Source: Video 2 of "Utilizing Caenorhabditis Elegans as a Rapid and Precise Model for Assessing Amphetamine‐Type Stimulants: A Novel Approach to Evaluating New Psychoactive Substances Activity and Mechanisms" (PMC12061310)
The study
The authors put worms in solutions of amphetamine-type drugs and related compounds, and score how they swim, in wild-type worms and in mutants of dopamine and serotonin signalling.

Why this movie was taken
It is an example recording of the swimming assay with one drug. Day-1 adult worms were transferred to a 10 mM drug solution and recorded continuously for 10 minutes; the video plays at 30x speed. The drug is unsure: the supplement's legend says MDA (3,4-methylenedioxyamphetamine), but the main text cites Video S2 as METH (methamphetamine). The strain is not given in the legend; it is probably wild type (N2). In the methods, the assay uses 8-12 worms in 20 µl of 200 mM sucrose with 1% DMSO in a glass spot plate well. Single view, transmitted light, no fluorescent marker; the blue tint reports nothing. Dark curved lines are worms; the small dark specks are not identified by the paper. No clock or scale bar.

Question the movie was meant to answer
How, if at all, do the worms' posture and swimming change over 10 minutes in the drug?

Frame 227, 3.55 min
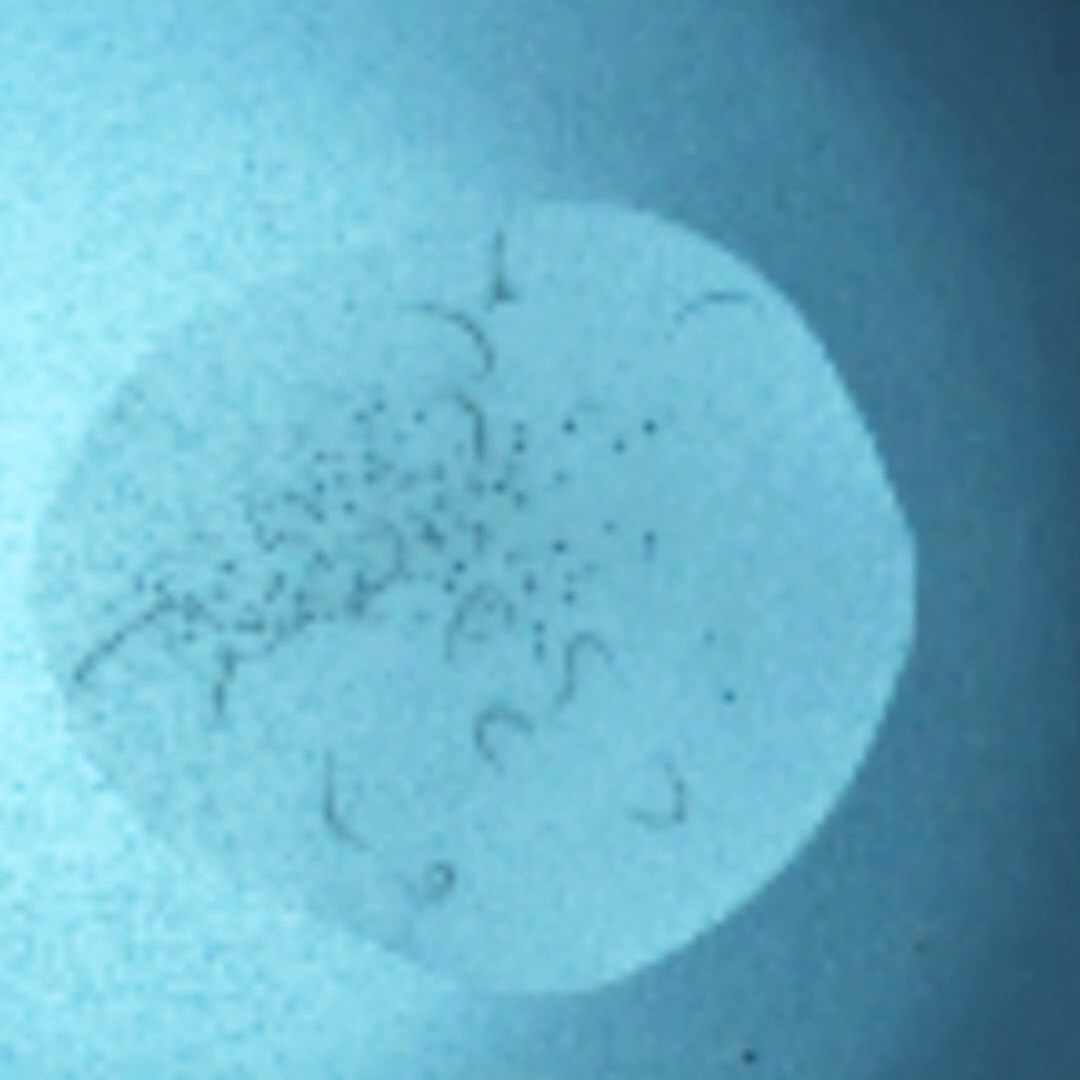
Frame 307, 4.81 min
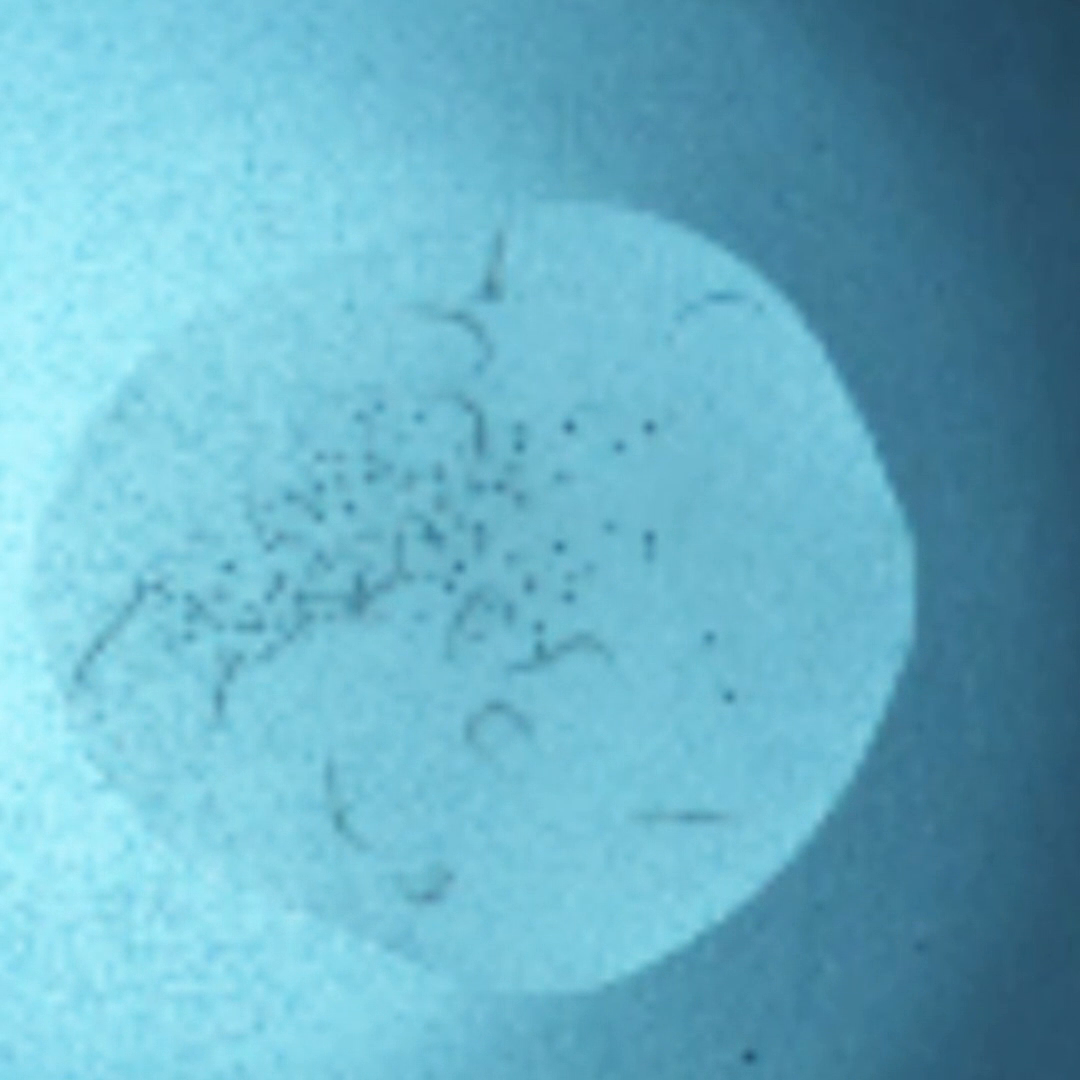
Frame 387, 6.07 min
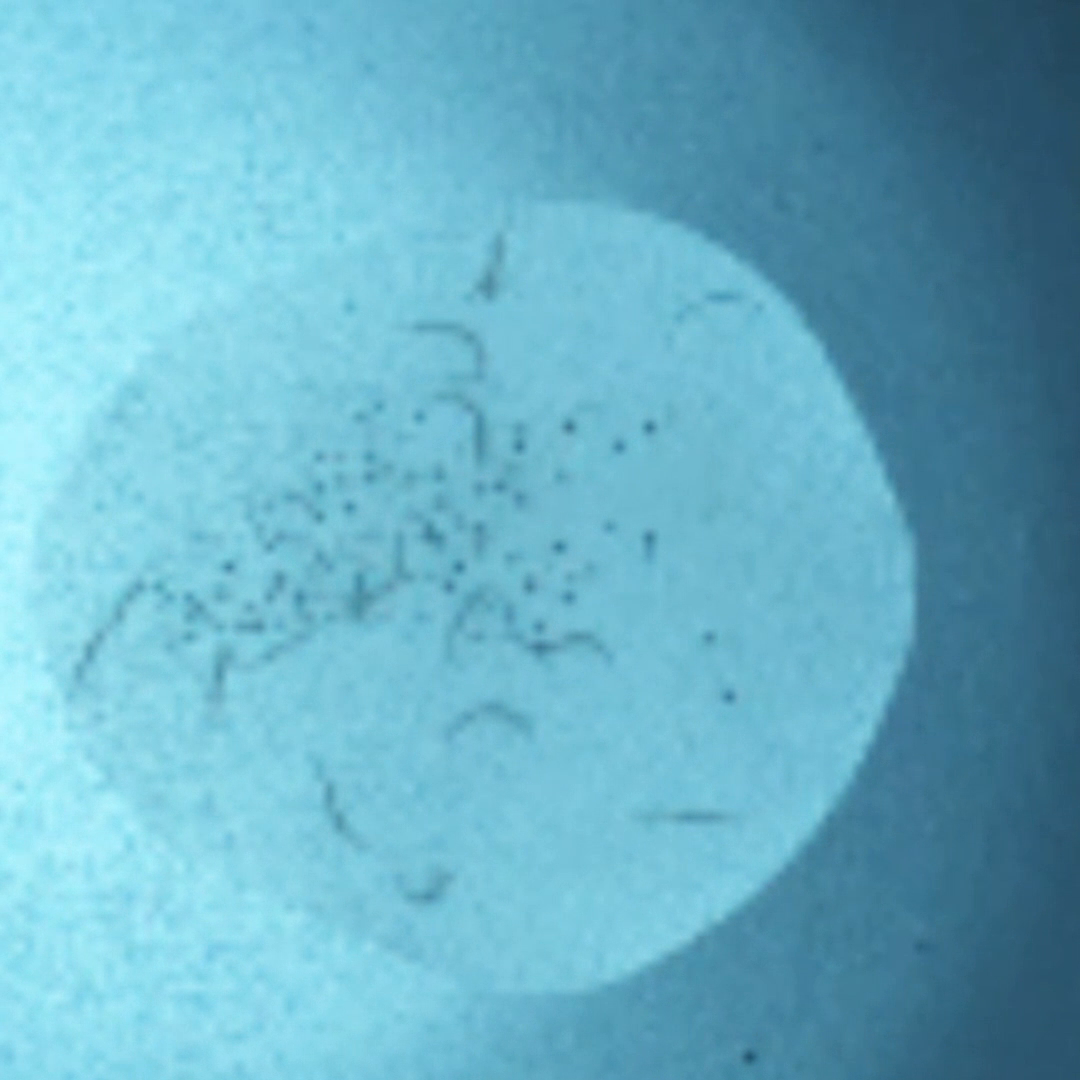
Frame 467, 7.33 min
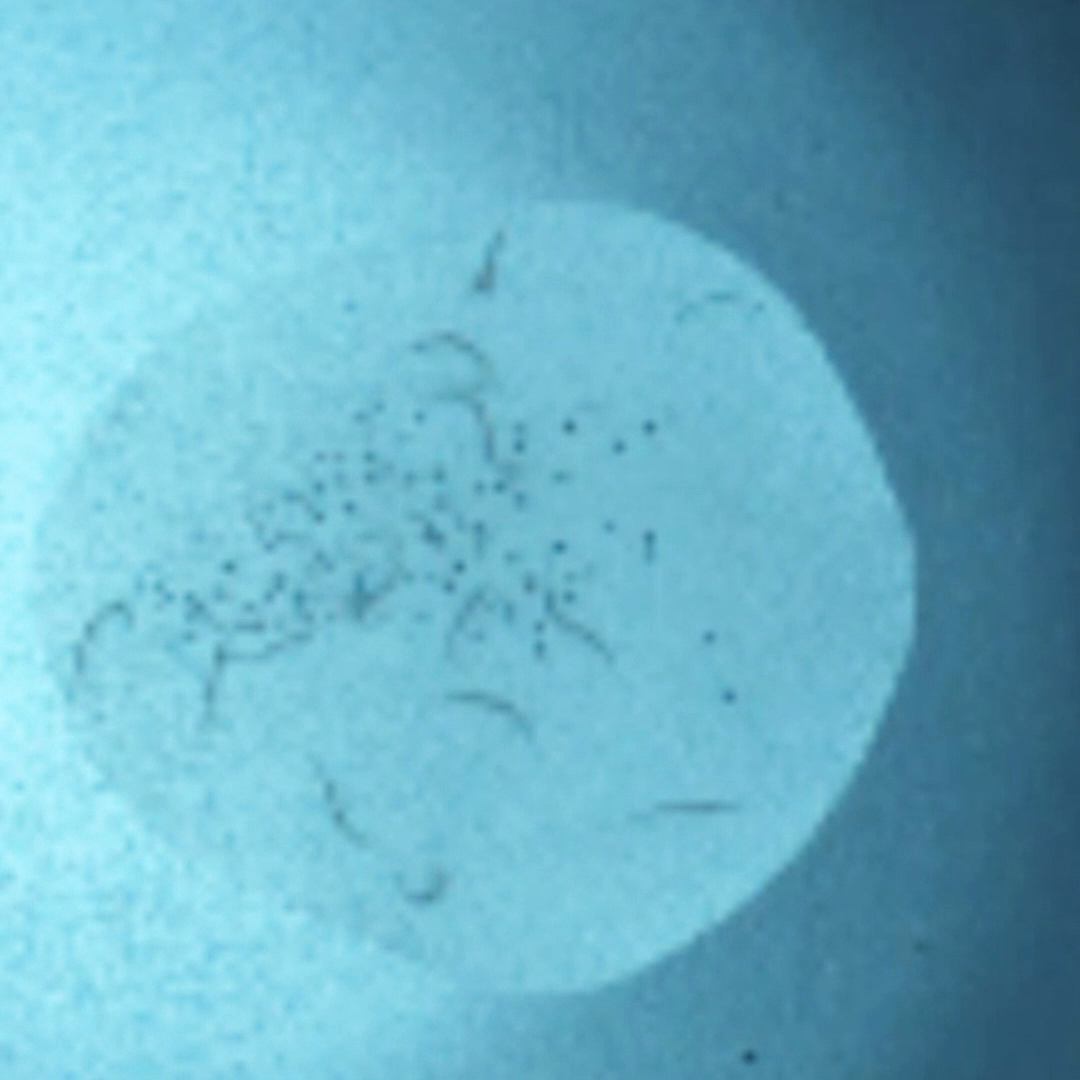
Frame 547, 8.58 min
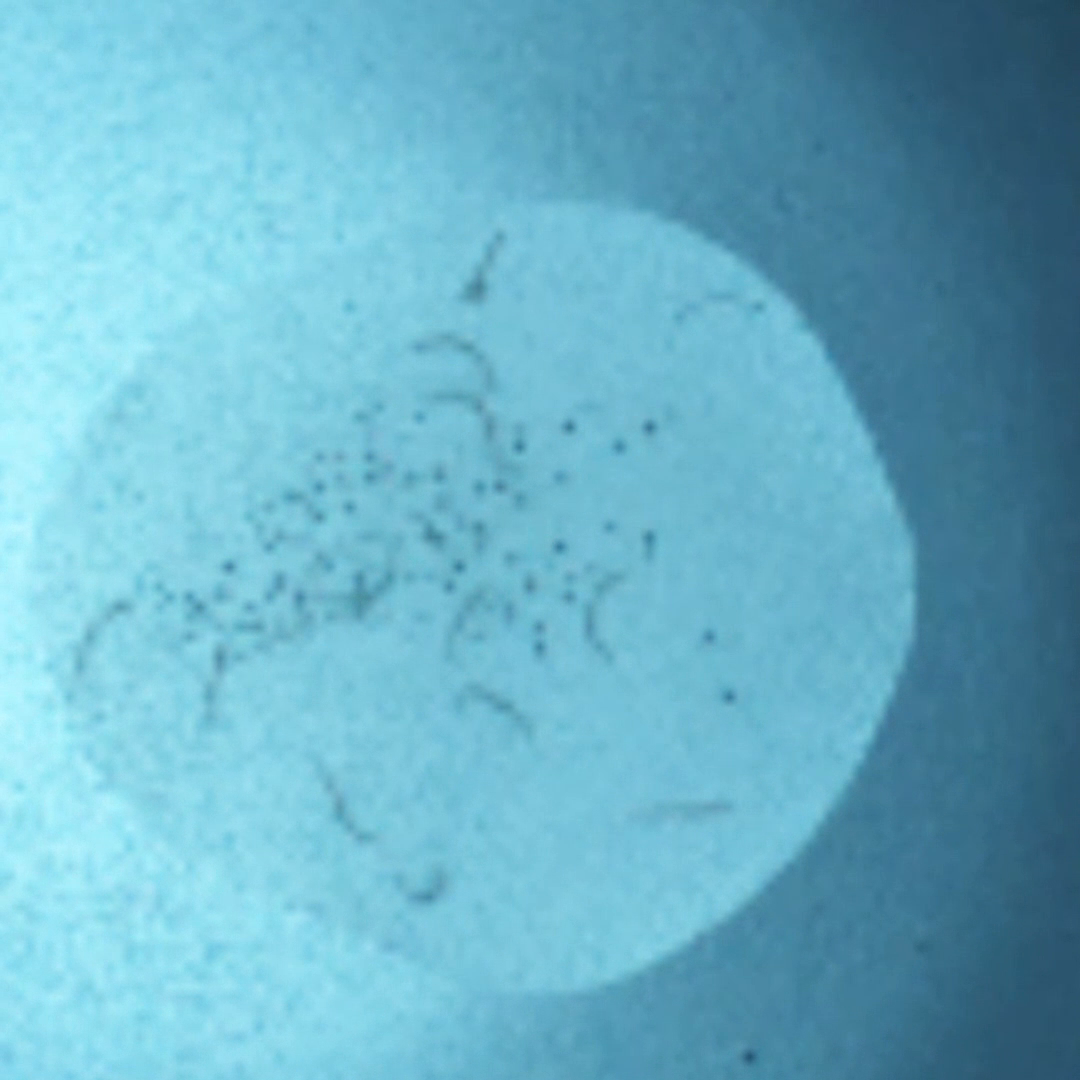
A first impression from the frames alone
Residual bends swing one end while the other end stays fixed. Frames: the same pattern recurs in several worms. In the lower-right worm one arm stays put while the other swings about a persistent sharp corner (2.85-4.28). Beside the centre, the body goes from nearly straight to a C with one end almost fixed (7.33-7.42). At the left rim the inner end curls while the outer end stays. In the lowest central worm one end swings and reverses curvature (9.42-9.70). Established knowledge: head and ventral-cord motor circuits can drive body regions separately. Inference: drive may fail regionally, with one body region still active, rather than uniformly. One end sticking to the glass or surface would look similar.

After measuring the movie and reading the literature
Drugged worms move one end, other end still
In one movie of drugged swimming worms, four chosen worms keep moving one end while the other end stays in the same place for a minute or more, and the movie cannot tell whether that end is held by the dish or has been silenced by the drug.

What is seen: in 4 of 4 worms picked out by the first reader, one end stays still while the other moves. In the lower-right worm the fixed end wanders by 3 px over frames 171-273 and the free end by 15-17 px. In the worm beside the centre, the body 15-30 px from the fixed end is still to within the measurement grid, and swings by 18-20 deg further out. The lowest central and left-rim worms show weaker versions. The corner, the straight-to-C change and the late curvature flip are visible. The other worms in the drop were not tracked, so this is not a frequency.

What is untested: the cause. No agitation, non-stick well, head-tail identification, muscle imaging or drug-free movie exists. The one test that could be run was mechanical, and only for the lower-right worm. A body free in viscous fluid that opens at a hinge must turn both arms; a two-link calculation gives 45 deg for the 'still' arm with equal arms, 62-69 deg if it is shorter. The observed arm varied by 5 deg, and turned by about 25 deg when the worm straightened. That is too little for a free body, so outside contact acts on this worm. The test is not clean: the free arm also flexes, the floor was not modelled, and the arm did turn somewhat. 

Other evidence is mixed. The left-rim worm swings as a whole about its outer tip in frames 141-207 before its base goes still, which suits anchoring; but earlier that tip itself shifts. In the beside-centre and central worms a stretch, not a point, is still, which needs adhesion along a length, stiffness, or inactive muscle. I put external holding at 0.6 and regional loss of drive at about 0.25. 

Repeats: clear in 0 of 3 other swimming movies. One AMPH worm has a steadier right end in one window and a steadier left end in another, which speaks against a consistent pattern. METH and MDMA worms coil and travel, though their ends were not tracked singly and S3 persistence reaches 0.49.

The paper scores uncoordinated swimmers per minute and plots about 100% by one minute at 10 mM METH and MDA. In the passages and two figures I opened it does not describe movement by body region in swimming. The nearest opened result is ethanol-treated dop-2 mutants that drag the posterior half. Worms sticking to labware is recognised, for plastic more than glass. What remains is modest: residual one-ended movement in four worms after the binary score has saturated, not evidence of regional neural failure.

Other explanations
1. Regional loss of motor drive with one end still active, the limp part resting on the floor: about 0.25. For: a still stretch, not only a point; several body sections can generate rhythm (PMC5780042, title and abstract only). Against: head and tail not resolved; outside contact is enough for a fixed position in the lower-right worm; the steadier end swaps in S1. 
2. Uniform weakening with no anchoring, last movements seen by chance at one end: about 0.1. For: persistent area rises from 0.56 to 0.71 between minutes 1 and 9 in the part of the drop measured. Against: the same end stays fixed for 1.6 to 3.7 min in each of 4 worms. 
3. Tip out of focus, foreshortened, or tracking or compression artefact: about 0.05. Against: the fixed patches match at 0.94-0.98 while the free patches of the same worms fall to 0.06-0.87, and the images agree by eye. For: some ring readings are erratic.

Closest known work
Nearest opened: PMC7877767 (opened, passages): dop-2 mutants in ethanol circle while dragging a flattened posterior half, with raised dopamine release. Same: a monoamine-linked state with one body half less active. Differs: mutant, ethanol, plate, head and tail identified, circuit tested. What is left as new here is only the description of one still and one moving end in 4 worms in one amphetamine-type swimming movie, cause unknown. 
PMC3411251 (opened, passages): SWIP with reversions to thrashing; whole-animal frequency, no body regions in what I read. 
PMC13743996 (opened in full): worms adhere to plastic tips and tubes; it says glass reduces loss, which weakens the sticking account for this glass well. 
PMC5780042 (not opened; abstract opening only): independent rhythm generation by body sections, no drug. 
PMC4415803 (opened, one passage): sites of monoamine action in locomotor circuits; no regional movement test seen. 
PMC12061310 (source, opened, passages): neck-locked crawling, roughly the reverse arrangement.

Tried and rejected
Whole-drop occupancy of the main movie in a check was rejected because the mask caught rim and background (about 57,000 px); it was repeated in part of the drop, used only as a trend, not for comparison between movies. A check gave no output and was rerun as a check. A first crop cut off the central worm and was redone. Reading the faint fixed ends as tails was considered and not claimed: resolution too low and depth unknown. Late skeletons of the lower-right worm failed in several frames and are not used. The two-link test was not run for the other three worms; the claim of outside contact is limited to the lower-right worm.

